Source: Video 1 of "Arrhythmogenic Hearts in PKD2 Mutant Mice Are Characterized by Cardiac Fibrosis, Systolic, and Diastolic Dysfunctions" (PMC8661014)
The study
The authors ask whether loss of Pkd2, which encodes the calcium-permeable cation channel polycystin-2, affects the structure and function of the mouse heart. Part of the work uses cultured heart muscle cells, in which Pkd2 is knocked down with lentiviral shRNA.

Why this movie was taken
It is the control for the knockdown. A primary mouse myocyte was exposed for 48 h to a lentivirus carrying non-specific scrambled shRNA, then loaded with the calcium dye Fura-2AM (excited at 340 and 380 nm) and imaged at 37 °C. Pseudocolour gives intracellular calcium: purple low, blue-green intermediate, yellow-red high. Single panel, one cell on black. The printed clock (seconds.milliseconds) runs from 00.000 to 11.486. No scale bar is visible in the frames checked.

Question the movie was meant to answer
How do intracellular calcium and cell shape behave over time in a control myocyte?

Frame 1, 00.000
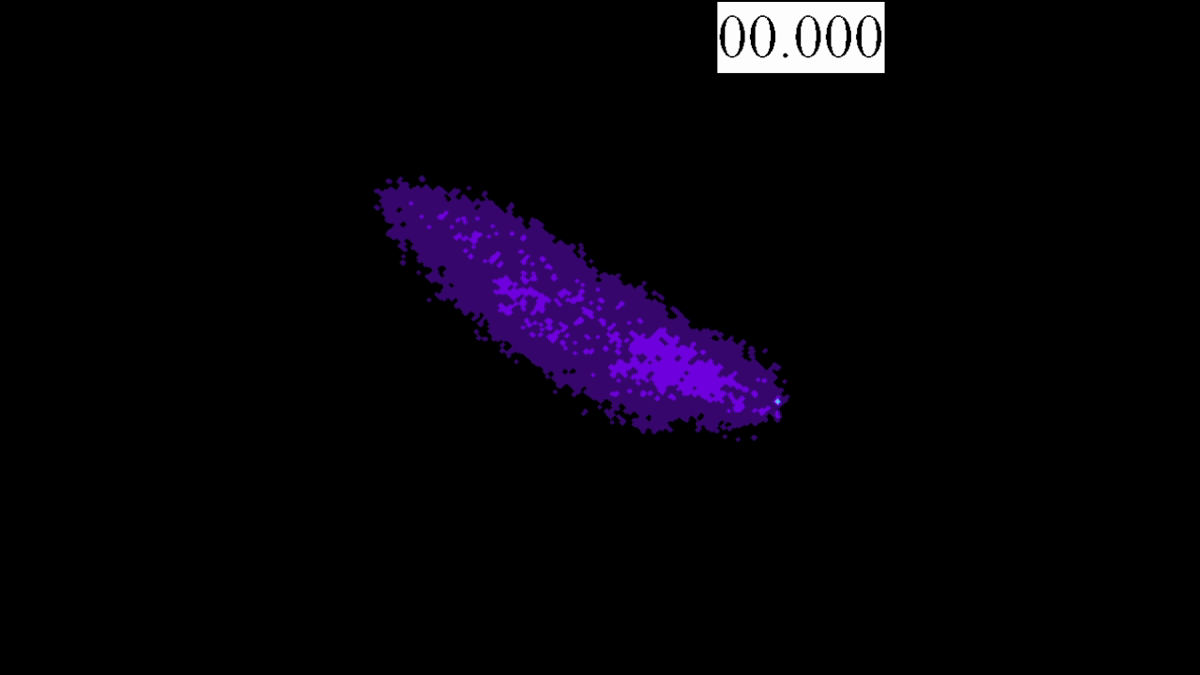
The heart muscle cell is at rest, between beats: Fura-2 reports low calcium along its whole length, and the cell lies elongated with tapered ends. One still cannot prove it is fully relaxed, so this length is a provisional baseline.

In cardiac myocytes generally, an action potential opens L-type calcium channels in the surface membrane and T-tubules. The small influx triggers ryanodine receptors to release much more calcium from the sarcoplasmic reticulum; calcium binds troponin C, myosin engages actin and the sarcomeres shorten. SERCA then pumps calcium back into the store while the sodium-calcium exchanger expels the rest, and the cell relengthens. Polycystin-2 is a calcium-permeable channel found largely in ER/SR membranes, so its loss could alter store content, release or resting calcium. This cell received scrambled shRNA and should keep its polycystin-2, giving the reference for each phase of that cycle.

Calcium is not perfectly even: a broad patch toward one end and scattered spots nearer the other read slightly higher, yet still in the low range. These are probably nuclear or compartmentalised dye, or ratio noise, rather than release sites; sparks would have to appear and vanish within tens of milliseconds, which one frame cannot test.

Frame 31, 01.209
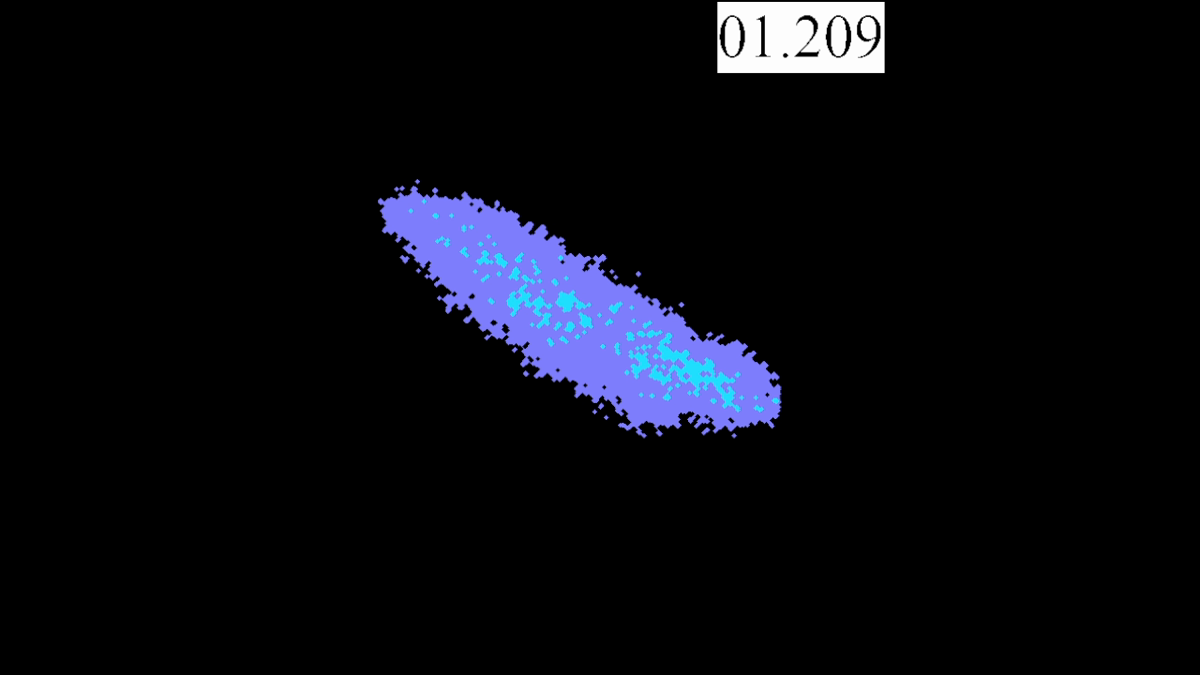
The myocyte has now been excited: after about a second of steady diastolic calcium, Fura-2 reports a jump from the low to the lower-intermediate range along the whole cell within the last 0.2 s. Both tapered ends rise with the middle, with no front between high and low regions. A spontaneous calcium wave, about 118 µm/s in injured rat heart (PMC9842683), would probably still be partway along. This fits an action potential triggering release at many T-tubule junctions nearly together. The evidence is coarse, because the display gives the whole cell one level plus a single higher step in its centre, so a shallow gradient would be hidden. The frame alone does not show whether calcium is still climbing or already being removed.

The cell is at most a few percent shorter than at rest, barely beyond the flicker of its edge, so contraction is not yet established. Contraction normally lags calcium, and the quiet second supports the starting length as a resting baseline.

The higher patches keep roughly the same central regions at rest and now, which argues against sparks and favours nuclei, compartmentalised dye or another fixed source.

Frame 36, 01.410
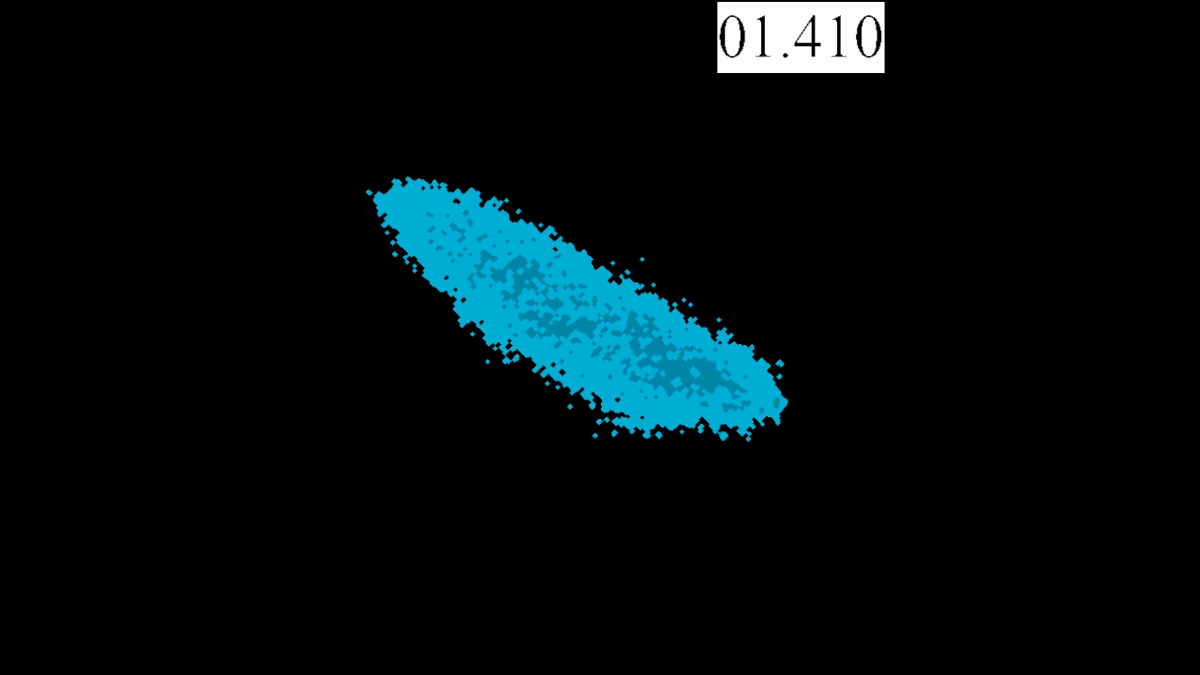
The myocyte's calcium is higher still: Fura-2 has moved up into the intermediate range along the whole cell, with both tips included and no wavefront. The open question was whether calcium was rising or falling at 01.209, and the higher reading favours the rising phase. It could also be falling now from a peak missed between samples; in mouse myocytes at 37 °C release usually peaks within tens of milliseconds. Ryanodine receptor release has probably outpaced SERCA and exchanger removal over the interval as a whole.

The cell is not shortening along with this rise. Its outline is about 3% longer and also about 6% wider than at 01.209, and a relaxing cell should lengthen while it narrows. Thin margins brightening above the display threshold therefore explain the change better than relaxation after a twitch, and the length is back within about 1% of its resting value. Calcium and length are not yet visibly coupled.

The central patches again read one step above their surroundings, supporting a fixed source.

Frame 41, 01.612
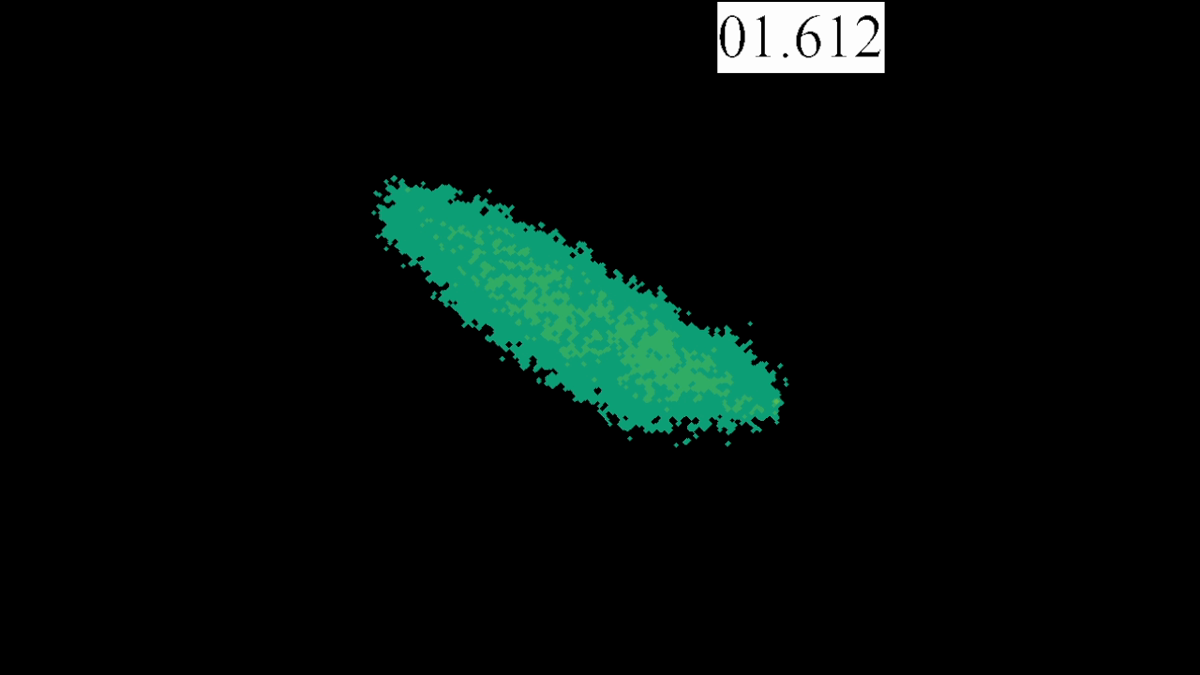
The myocyte's cytosolic calcium is still climbing: Fura-2 moves further up the intermediate range along the whole cell, again with both tips included and no travelling front. This third successive rise makes the idea that calcium was already falling at 01.410 unlikely for a single transient.

By the printed clock the climb has lasted at least 0.4 s, far slower than the tens of milliseconds typical of release in mouse ventricular myocytes at 37 °C. Entry and store release are therefore probably outpacing SERCA and the exchanger over a prolonged period. Slower release in a cultured cell or a response to an added stimulus could explain this, as could sparse sampling of different beats or a clock that does not show true time.

Contraction is still not evident, because the cell is only about 2% shorter, within its edge flicker.

The higher patches now form a more continuous axial band, which weakens a purely nuclear explanation and makes a thickness or background effect on the ratio plausible.

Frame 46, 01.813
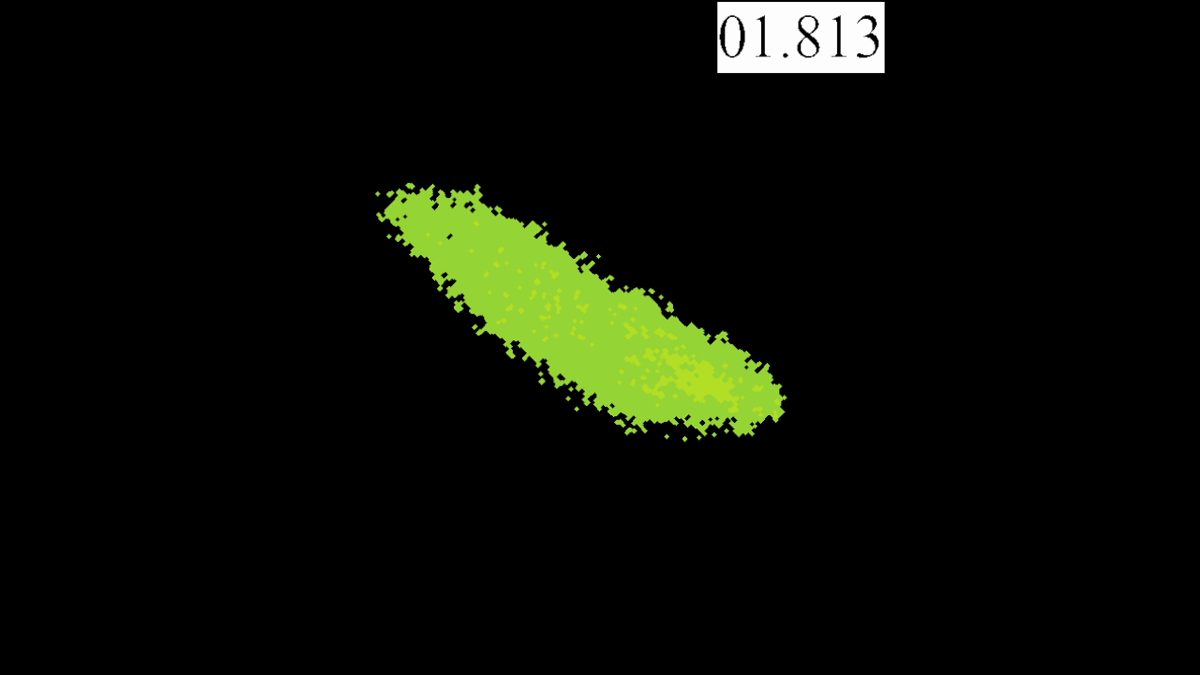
The myocyte's calcium is still rising, and this is a large step: Fura-2 has moved from the blue-green range to yellow-green, approaching the high range, nearly uniformly from tip to tip. Four successive increases over at least 0.6 s make chance sampling of unrelated beats less likely, though near-periodic beats sampled at about 0.2 s could mimic one slow rise. If the clock is right, calcium supply is still outpacing removal. Sustained entry plus ryanodine receptor release is probable, but the movie cannot separate them.

Contraction remains undetectable despite this higher calcium: the tips stay about as far apart, and the middle is slightly narrower, whereas a shortening cell should thicken. The narrowing is perhaps a masking effect, since 380 nm-excited signal dims as calcium rises. Myofilament activation may be weak, or attachment may be restraining the cell.

The axial band has broken into scattered spots, leaving a distinct patch toward one end, so only that patch still supports a fixed source.

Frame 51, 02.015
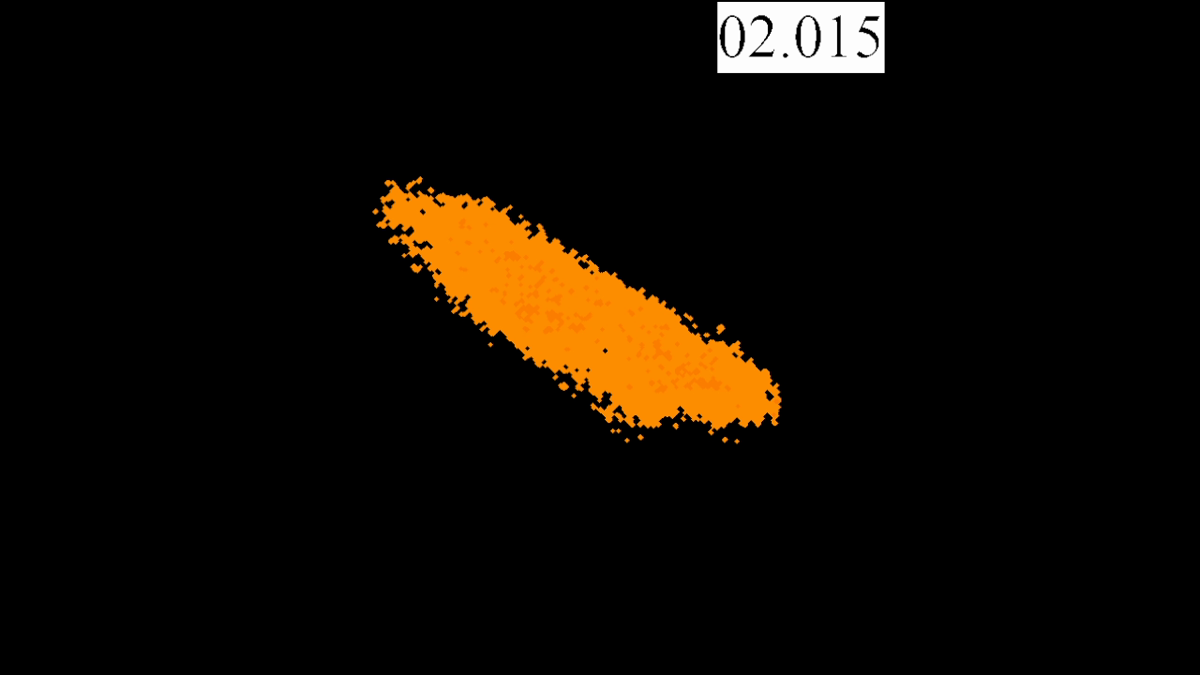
The myocyte's calcium has now reached the high range: Fura-2 moves from yellow-green to orange along the whole cell, both tips included, again without a front. This fifth successive rise means at least 0.8 s of net calcium gain by the clock, so a slow, sustained load fits better than the brisk action-potential release first proposed, though aliased beats or a wrong clock are not excluded. Store release, surface entry or slowed removal could each contribute. The uncalibrated scale cannot show whether the rise is accelerating, and nothing yet marks this as the peak.

Contraction remains unestablished: the cell is at most about 1% shorter and no thicker. The usual lag of tens of milliseconds no longer explains this; firm attachment or poorly working myofilaments after culture are possible.

The patch toward one end has faded while spots nearer the other end have strengthened, so the earlier focus on that single patch was too narrow. Both central regions recur, possibly two nuclei or thicker cytoplasm.

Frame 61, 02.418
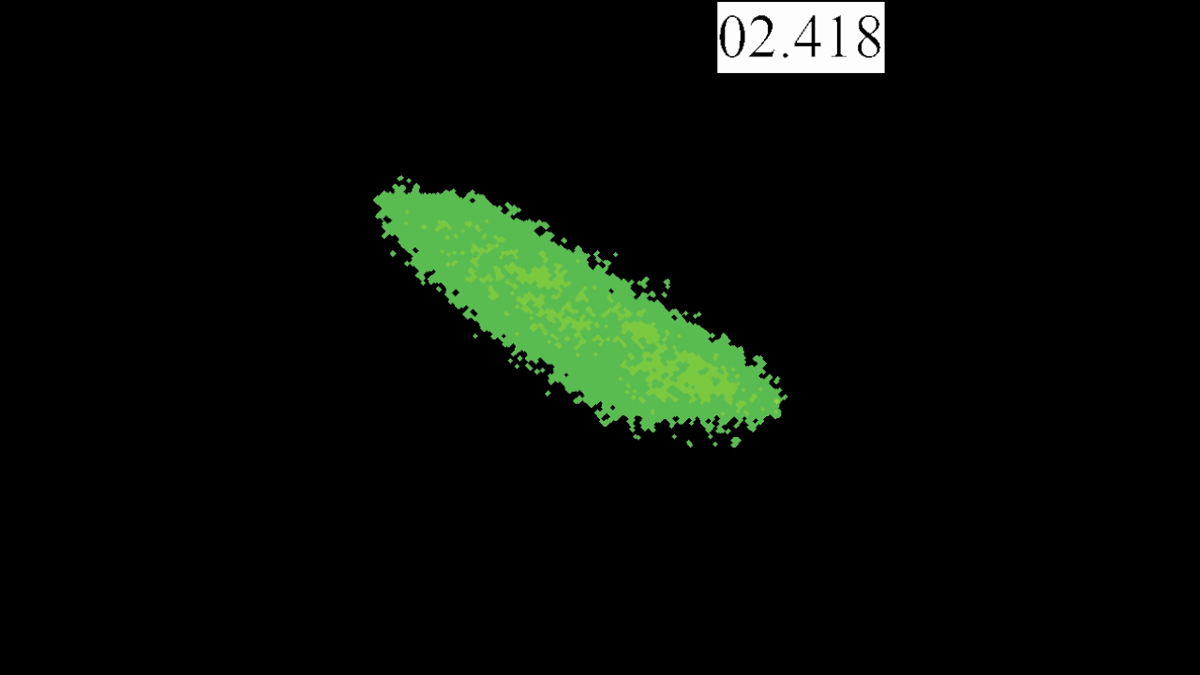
The myocyte is now clearing calcium: Fura-2 falls from the high range through an upper-intermediate level at 02.216 to mid-intermediate at 02.418, evenly from tip to tip. The sampled peak was therefore near 02.015, and the slow, sustained load I favoured has turned into a reversible transient. Removal now exceeds release and entry. In rat ventricular cells SERCA does about 90% of this work and the sodium-calcium exchanger with the plasma-membrane pump does the rest (PMC4509554). SERCA spread throughout the SR would explain the even decline, but the movie cannot apportion the routes.

The fall is somewhat slower than the rise: calcium reads higher 0.2 and 0.4 s after the sampled peak than it did 0.2 and 0.4 s before it. That is the usual direction for a cardiac transient, although the two limbs are far closer in speed than in a normal beat. Aliased beats or an unreliable clock remain possible.

Relengthening is not established: the cell is only 1–2% longer, within edge flicker. The outline fills in near one end, consistent with recovering 380 nm-excited signal. Both central regions persist as calcium falls, again favouring a fixed source over sparks.

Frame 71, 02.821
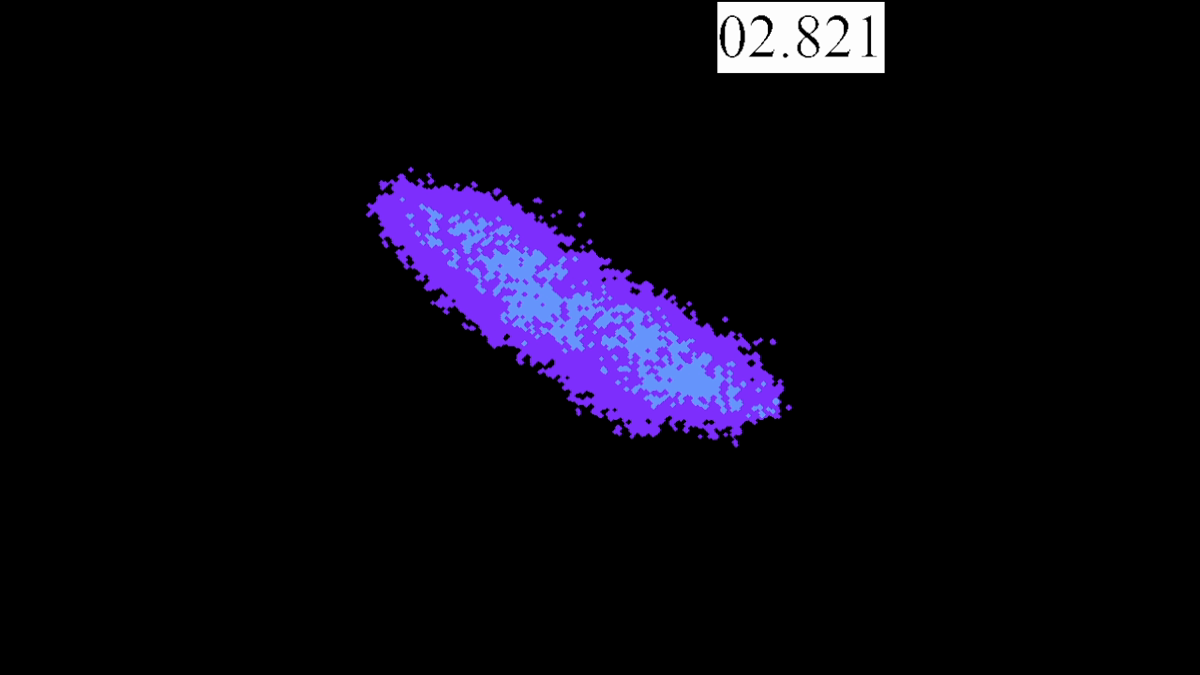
The myocyte has cleared most of its calcium load and is back in the low range: Fura-2 falls from mid-intermediate through the lower-intermediate range at 02.619, evenly from middle to tips. It has not yet reached its starting value, because the body of the cell still reads clearly above the darkest level it held before the transient. The return to the low range argues against a lasting calcium overload in this control cell. SERCA has probably refilled much of the store while the sodium-calcium exchanger expelled what entered, though Fura-2 here does not measure store content.

By the clock the decline has lasted about 0.8 s and is incomplete, so it is slower overall than the 1.0 s climb from rest to sampled peak would suggest at first sight. Both limbs still last far longer than in a single mouse beat, which keeps aliased beats or a wrong clock possible; the uncalibrated scale could also hide a slow tail.

Relengthening is still not established: the outline is about 2–3% longer but about 10% wider too, which points to margins brightening above threshold. Both central regions remain one step higher, strengthening the case for a fixed source.

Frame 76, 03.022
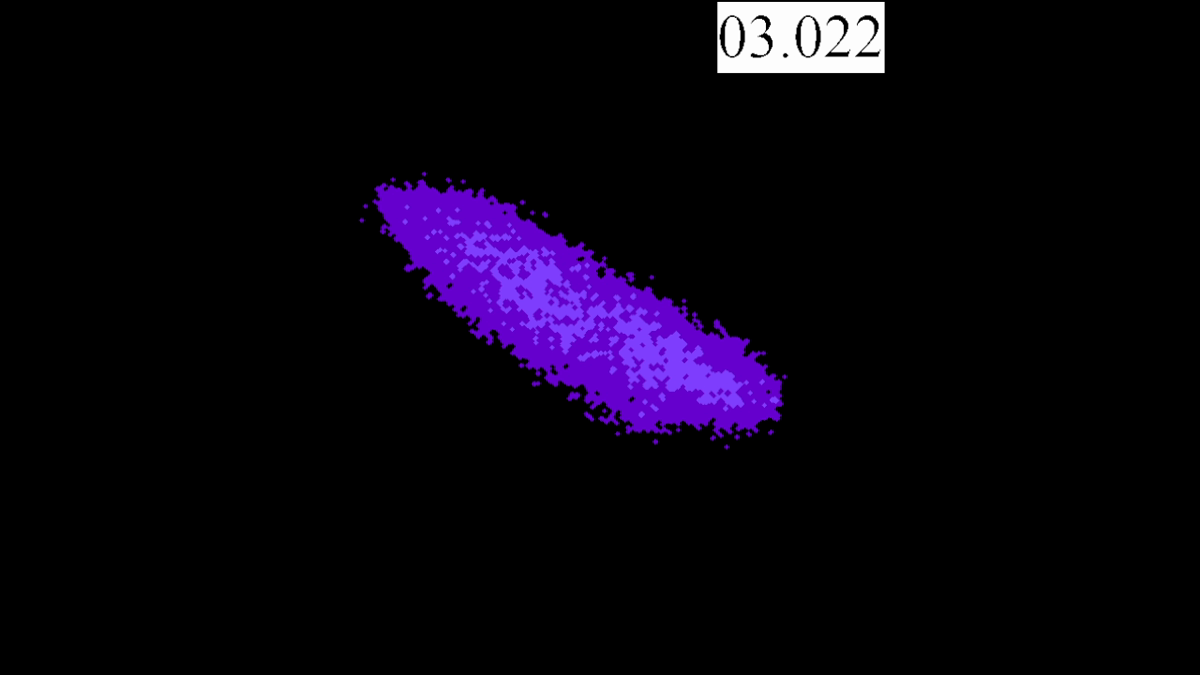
The myocyte is still removing calcium: Fura-2 drops another step within the low range, evenly from middle to tips. The central regions now read about where their surroundings did 0.2 s ago, and the decline has lasted at least 1.0 s by the clock.

SERCA and the sodium-calcium exchanger are probably still outpacing leak and entry. This step stays within the low range, so it may be the start of a slow tail, but the uncalibrated scale cannot confirm slowing. The body of the cell remains above the level it showed in the opening second, closer to what only the central regions read then. Removal may therefore be incomplete, or the cell may be settling at a slightly higher diastolic calcium after its transient; later frames must show which.

Length differs by only about 1%, so calcium and shape remain uncoupled. The central regions fall with the rest of the cell yet keep their offset, again favouring a fixed source.

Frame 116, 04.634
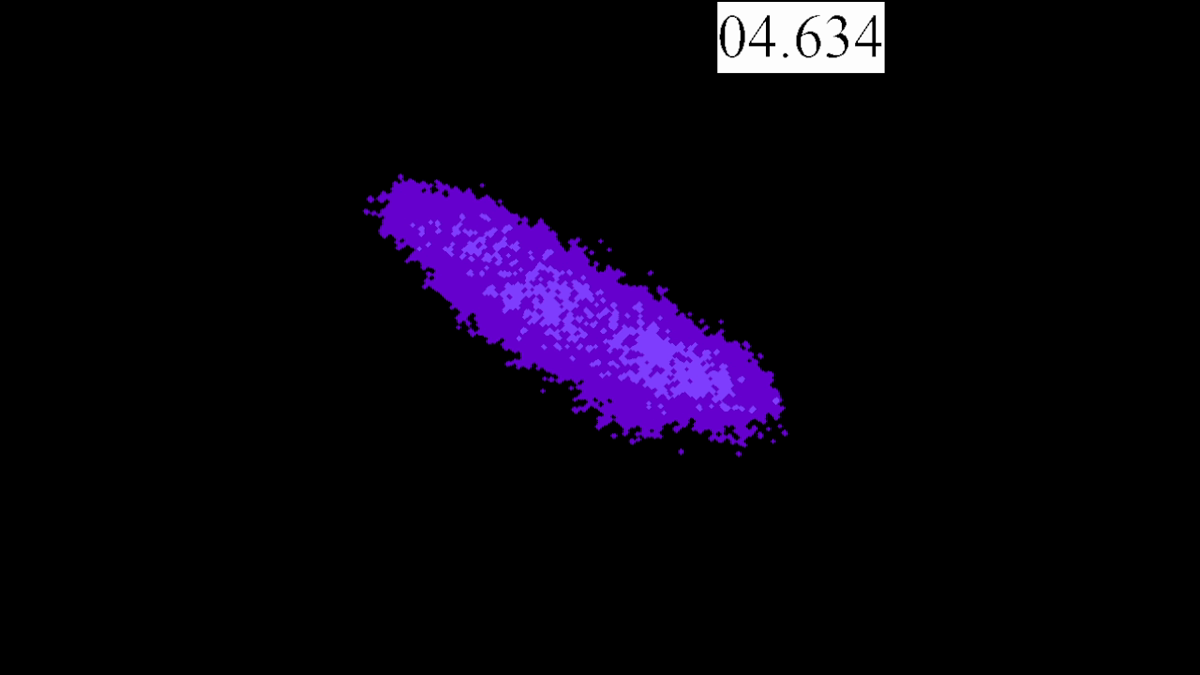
The myocyte is in diastole: for about 1.6 s Fura-2 keeps most of the cell at the level reached at 03.022, so calcium removal and leak are now nearly balanced. That level is still above the opening one, so resting calcium has not returned all the way to its start, or the ratio baseline has moved.

Only the central regions shift. Their slightly higher spots thin out until about 04.0, then return by 04.634, together in both regions. The cell's whole outline shrinks and refills in step with them, by about 15% in area. Calcium need not do that at an unchanged body level, whereas a change in total dye signal would alter the spots and the dim margins together. The spots therefore give no good evidence for a slow final fall or a faint recovery of calcium, and SERCA and the sodium-calcium exchanger appear simply to be holding a steady state.

The central regions nearly lost their contrast, so the constant offset I described was overstated; a small fixed offset crossing a display step would explain it. Length dips by about 5% and recovers with the same signal, so resting shape is unchanged.

